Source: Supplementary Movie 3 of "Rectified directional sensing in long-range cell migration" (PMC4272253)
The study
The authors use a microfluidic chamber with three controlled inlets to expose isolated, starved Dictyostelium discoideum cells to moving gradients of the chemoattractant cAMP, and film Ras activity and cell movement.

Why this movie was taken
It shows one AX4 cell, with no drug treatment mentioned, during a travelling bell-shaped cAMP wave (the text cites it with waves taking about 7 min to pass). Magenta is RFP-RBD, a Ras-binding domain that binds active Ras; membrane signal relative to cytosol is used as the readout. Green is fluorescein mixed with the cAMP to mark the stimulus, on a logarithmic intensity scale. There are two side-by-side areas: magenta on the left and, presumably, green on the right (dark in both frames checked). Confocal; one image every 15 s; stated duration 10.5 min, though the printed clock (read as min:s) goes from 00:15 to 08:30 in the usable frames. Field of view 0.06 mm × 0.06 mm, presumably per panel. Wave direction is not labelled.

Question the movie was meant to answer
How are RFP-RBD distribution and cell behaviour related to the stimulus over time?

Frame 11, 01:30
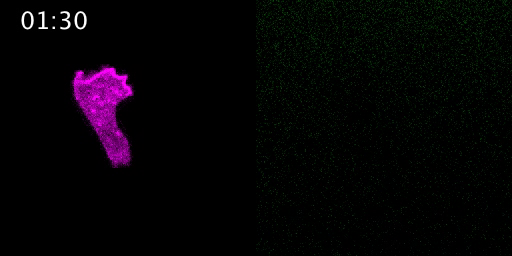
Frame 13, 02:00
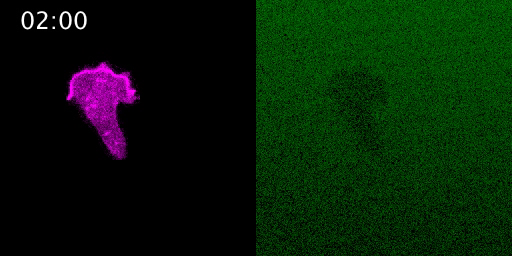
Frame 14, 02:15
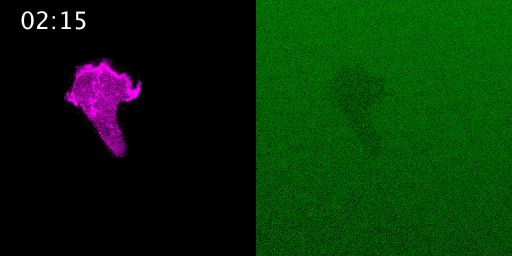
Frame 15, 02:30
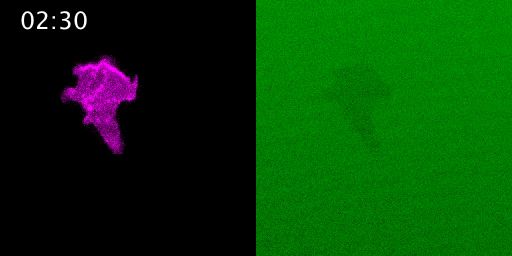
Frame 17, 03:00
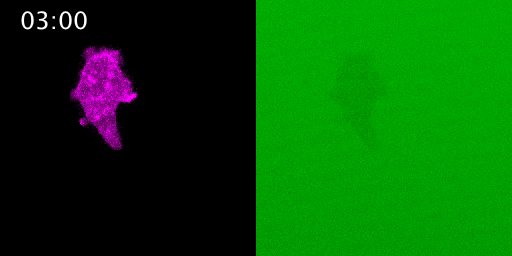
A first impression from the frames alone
The flank arm grows from an old Ras-rich front corner that stays almost fixed on the substrate for over 4 min. Seen: the labelled front corner of 01:15–02:00, the curled cup of 02:15, the spikes of 02:30 and 03:00, the small point of 03:30–04:30 and the arm of 05:00–05:45 form an apparently continuous chain at one flank. By eye, this site shifts along the old axis by only about 1–2 µm relative to the field, while the leading edge moves on by about 5 µm and then retreats. The arm extends only after the crest. Inference: the corner may be a substrate anchor, or a cortical landmark with leftover Ras or actin machinery, that keeps a memory of the earlier front and is reused once side suppression weakens. The notes trace the arm only to the spike of 03:45. Alternatively, any side point of a crawling cell tends to stay put on the substrate, so the reuse may be chance.

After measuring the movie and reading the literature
Old front corner becomes the later side arm
In one crawling amoeba, a corner of the front edge stayed at one spot in the image after losing its Ras-sensor signal and a side arm later grew from it, but other protrusions of this cell showed no clear preference for old corners, so memory is not shown.

The tests that the reuse claim needs first. A preference for old corners across many cells cannot be tested: there is one cell, and the other two movies are too coarse. Within this cell I ran it: of 32 flank extensions, 17 began nearer than the median outline point to a site that was convex 30 s before, and 12 of 27 at 75 s (5/9 and 6/9 in frames 18–29). These events overlap in time, and the result is near chance. Adhesion was not imaged.

The observation itself stands, for one arm. While this Dictyostelium cell climbed the front of a cAMP wave, its broad leading edge had two side corners. The right one can be followed in 22 of 22 frames from 01:00 to 06:15. From 01:15 to 05:45 its position along the old axis varies by 0.62 µm (SD), while the front advances about 6 µm and retreats about 3 µm. At 03:30–04:00 it is only a blunt angle. The edge then grows about 5 µm, starting at the fluorescein maximum.

Several measurements trim the reading. Both flanks are nearly static, so fixity is not special, and slowing by the crest is the population norm (Supplementary Fig. 2a). The site's RBD excess over other convex points disappears in frames 18–22 and returns weakly in 23–29, so no lasting Ras mark is visible. Of three flank convexities left at frames 18–22, two re-extend and the left shoulder does not; the left arm comes from a corner that slid over 6 µm. At 75 s the arm's own start ranks 0.43 against other outline points.

The ordinary part is known: stopped pseudopods become side bumps fixed to the surface (PMC3212573; PMC3305346), described as retracted after about a minute, passive or shrinking. Positional memory is known too, but held only about 28 s before decaying (PMC7877599). What is left as new is a single example of growth from an unusually long-lived bump.

The paper prints the two states, apparently of this cell turned by 90°, in Fig. 2f without linking them. Fig. 1d hides early contours under late ones.

I conclude that the chain is real and the site is probably a known kind of foothold. Reuse as memory is unproven and, in this cell, not favoured over chance. Contact imaging with RBD in many cells would decide.

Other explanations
1. Chance in a nearly static cell with few flank corners. For: event test near chance; the arm's rank at 75 s is 0.43; left shoulder not reused; right-flank circular shifts match early-late curvature in 6–10% and radius in 10–13% of shifts, left flank 6–21% and 33–39%. Against: two of three remaining convexities re-extend, which is few. About 60%.
2. Positional memory at the site through a local actin/SCAR mark. For: such memory exists. Against: it is held about 28 s and then decays with a half-time of about 13–15 s, shorter than this gap. About 10%, within the 25% above.
3. Persisting Ras activity at the site. Against: no RBD excess in f18–22, within the noise of an edge ratio. About 5%, within the 25%.
4. The corner vanished and an unrelated spike arose nearby. For: blunt in f19–21, 15 s sampling. Against: curvature stays above 0.46 /µm. About 10%.
5. Drift or focus change. Against: flanks superimpose while front and tail move. Below 5%.

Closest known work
NEAREST: PMC3212573 (opened), Amoeboid Cells Use Protrusions for Walking, Gliding and Swimming: stopped pseudopods become side bumps fixed to the substrate, presumed adhesions, retracted at the rear after about 1 min. Same: origin and fixity. Differs: over 4 min here, and an arm grows from it (1 case).
PMC3305346 (opened): flank curvature bumps start at the front, are stationary relative to the surface and lie at surface contacts; passive or shrinking. Same: fixed corner. Differs: later growth.
PMC7877599 (opened): pseudopods restart at a previous position; memory held about 28 s, then lost with a half-time of about 13–15 s. Differs: longer gap here, and reuse not shown statistically.
PMC2668753 (opened): split versus de novo pseudopods. PMC7465517 (opened): review of the same memory.
LEFT AS NEW: one example of an arm growing from a long-lived side bump after its local RBD excess had gone.

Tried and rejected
Preference of flank extensions for earlier convex sites: tested, not found at 30 or 75 s. Circular-shift tests: suggestive on the right, inconclusive on the left. Farthest-right point as tracker: jumps between the cup's prongs in f14–15, replaced by curvature-weighted position. Most-concave-point neck tracker: unstable (2.7 µm range), not used. Movies 1 and 2: too coarse. Fig. 1d contours: early outlines hidden. Cannot be run here: contact imaging, faster sampling, many cells.

